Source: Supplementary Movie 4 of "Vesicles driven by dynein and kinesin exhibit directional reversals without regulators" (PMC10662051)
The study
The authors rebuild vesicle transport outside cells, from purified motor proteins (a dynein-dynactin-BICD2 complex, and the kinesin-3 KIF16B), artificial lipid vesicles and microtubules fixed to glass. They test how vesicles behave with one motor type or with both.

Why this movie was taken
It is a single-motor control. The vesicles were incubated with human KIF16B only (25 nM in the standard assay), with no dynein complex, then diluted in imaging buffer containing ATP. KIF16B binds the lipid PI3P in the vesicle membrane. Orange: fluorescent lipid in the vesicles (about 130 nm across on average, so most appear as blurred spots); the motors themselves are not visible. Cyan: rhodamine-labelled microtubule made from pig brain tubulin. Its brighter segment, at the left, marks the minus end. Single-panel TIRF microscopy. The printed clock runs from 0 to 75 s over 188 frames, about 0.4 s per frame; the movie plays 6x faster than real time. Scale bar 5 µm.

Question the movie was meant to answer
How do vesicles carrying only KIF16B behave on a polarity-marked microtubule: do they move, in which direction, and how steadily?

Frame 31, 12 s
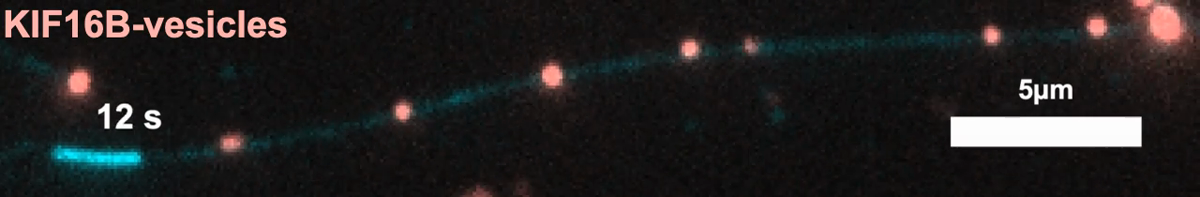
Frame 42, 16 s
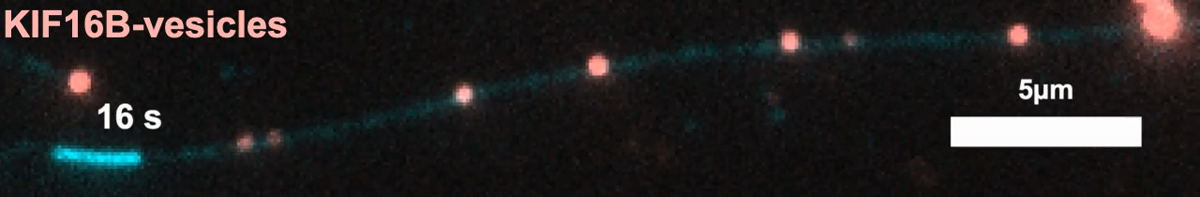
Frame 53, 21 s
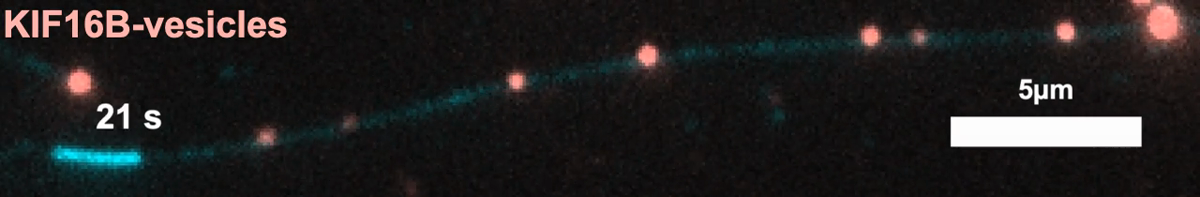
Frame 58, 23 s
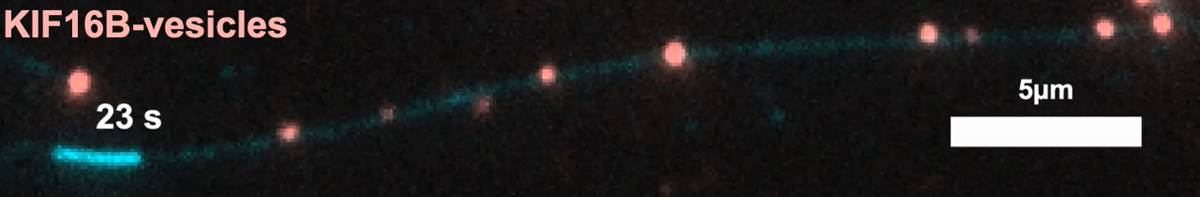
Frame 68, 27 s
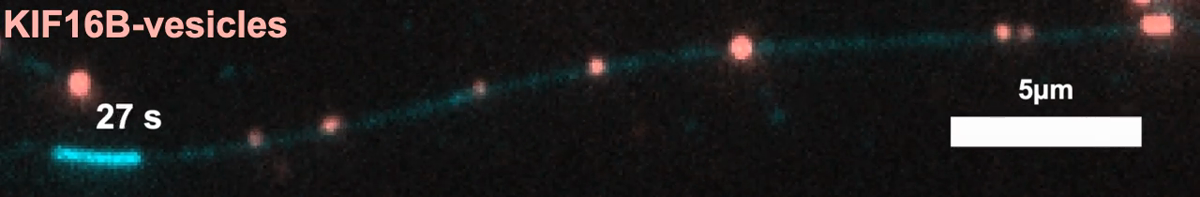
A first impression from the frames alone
One vesicle appears to stay in a slow state for about 65 s and 15 µm without detaching. The vesicle captured at about 10 s can be linked through the sheets to the mid-track creeper at 75 s. It covers roughly 15-16 µm at a mean near 0.24 µm/s and seldom leaves the 0.2-0.35 µm/s range after its first stall. Others cross the same lattice at 0.5-0.7 µm/s. A slow state this lasting suggests a stable vesicle property: many motors hindering each other, one inactive motor dragging, or partly autoinhibited KIF16B. Ordinary fluctuation should average out over such a run. The long attachment probably favours several motors over one.

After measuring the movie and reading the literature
One vesicle crawls slowly for a minute
One artificial vesicle pulled only by the motor KIF16B crawled about 16 µm in 65 s, more slowly than the nine other vesicles tracked on the same microtubule, and most of those also roughly kept their own speed; why is untested because the motors cannot be seen.

First, what could not be tested. Motors are invisible, so nothing here shows why the vesicle is slow. The one proxy, brightness for size, did not predict speed (rho=-0.35, p=0.30). There is no second KIF16B-only vesicle movie.

What is seen is one slow vesicle among 10 on one microtubule. In a straightened kymograph it is one line from its landing at about 10 s to the end: 16.0 µm in 64.6 s, mean 0.247 µm/s. After an opening stall it averages 0.274, with 90% of 4-s windows between 0.20 and 0.35. Two dim vesicles merge with it, and both times the dim one arrives from behind and leaves in front with its signal unchanged, so a swap is unlikely. It is the slowest in 7 of 8 two-micrometre stretches; in the other one vesicle matches it, and around 12-14 µm nearly all slow down. The first reader's contrast with neighbours at 0.5-0.7 µm/s holds for about half of them.

The other vesicles also tend to keep their speed: halves agree within 0.10 µm/s in 10 of 11 track pieces (r=0.86; 0.81 without the slow one). Against this, one vesicle fell from 0.43 to 0.27, another averaged 0.26 around a stall and then 0.44, and without the slow vesicle the lag correlation is only 0.09 at 20 s. The memory claim is therefore suggestive.

A likely cause is a lasting difference in motor load. The paper's tables show KIF16B-only vesicles slowing from 0.60 to 0.31 µm/s between 10 and 75 nM, though not between 25 and 50, and single motors run only 0.63 µm, so several must act. My simplified simulation keeps no memory with redrawn motors and too much with permanent ones, but the first follows from its design, and its speed rose with motor number, contrary to the paper. It does not support a motor-number explanation. One stuck motor is less likely but not excluded.

The source draws this track in Fig. 2c, and its speed falls inside the Fig. 3c range. In what I read it does not ask whether speed belongs to the vesicle; several supplementary figures were not opened. Opened work on kinesin-1 liposomes and fluid cargoes does not report it either. In Movie 5 a dual-motor vesicle left a slow plus-end state, 0.18 to 0.75 µm/s.

Verdict: observation confirmed, interpretation partly supported, a modest new case of a known kind.

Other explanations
1. Ordinary tail plus slow fluctuation, no lasting vesicle property: about 12%. For: 0.25 lies inside the Fig. 3c 5-95% range (about 0.18-0.67); weak lag correlation without this vesicle; E and G change speed. Against: permutation and split-half results. 
2. One persistently attached inactive or partly autoinhibited motor as drag: about 10%. For: about 20% inactive. Against: model detachment 0.7/s versus over 60 s needed. 
3. Vesicle-specific mechanics (two vesicles stuck together, surface contact, protofilament choice): about 10%. For: signal rises along the track. Against: the spot stays compact over 16 µm. 
4. Identity swap or tracking error: about 3%. 
5. Lattice, ATP or drift: about 3%. A common slow zone exists at 12-14 µm, but the vesicle is slowest in 7 of 8 bins.

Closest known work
Nearest, opened: PMC10662051 (source). Same: this track drawn in Fig. 2c, broad speed range, slower speed with more KIF16B. Left as new: only that speed looked vesicle-specific in this one movie. 
PMC11526910 (passages opened): 120 nm liposomes with several kinesin-1, slightly slower than single motors, attributed to the slower motors in the group; different motor, no long per-vesicle memory in the passages read. 
PMC9212169 (passages opened): simulation of membrane fluidity and motor interference for kinesin-1; theory. 
PMC6610617 (search abstract only, not opened): kinesin-1 gliding on lipid bilayers. 
Four title/abstract searches found no per-vesicle speed memory for KIF16B; not proof of absence.

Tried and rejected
Identity swap (intensities). Purely local slow lattice: slowest in 7 of 8 bins, though a shared slow zone exists. Repeated frames. Brightness as predictor: not supported (rho=-0.35, p=0.30). Reader's '0.5-0.7 for others': true for only about half. Own simulation as evidence on motor number: dropped, since its speed rose with motor number, opposite to the published trend. My earlier statement that the vesicle is slowest in every bin was wrong and is corrected.

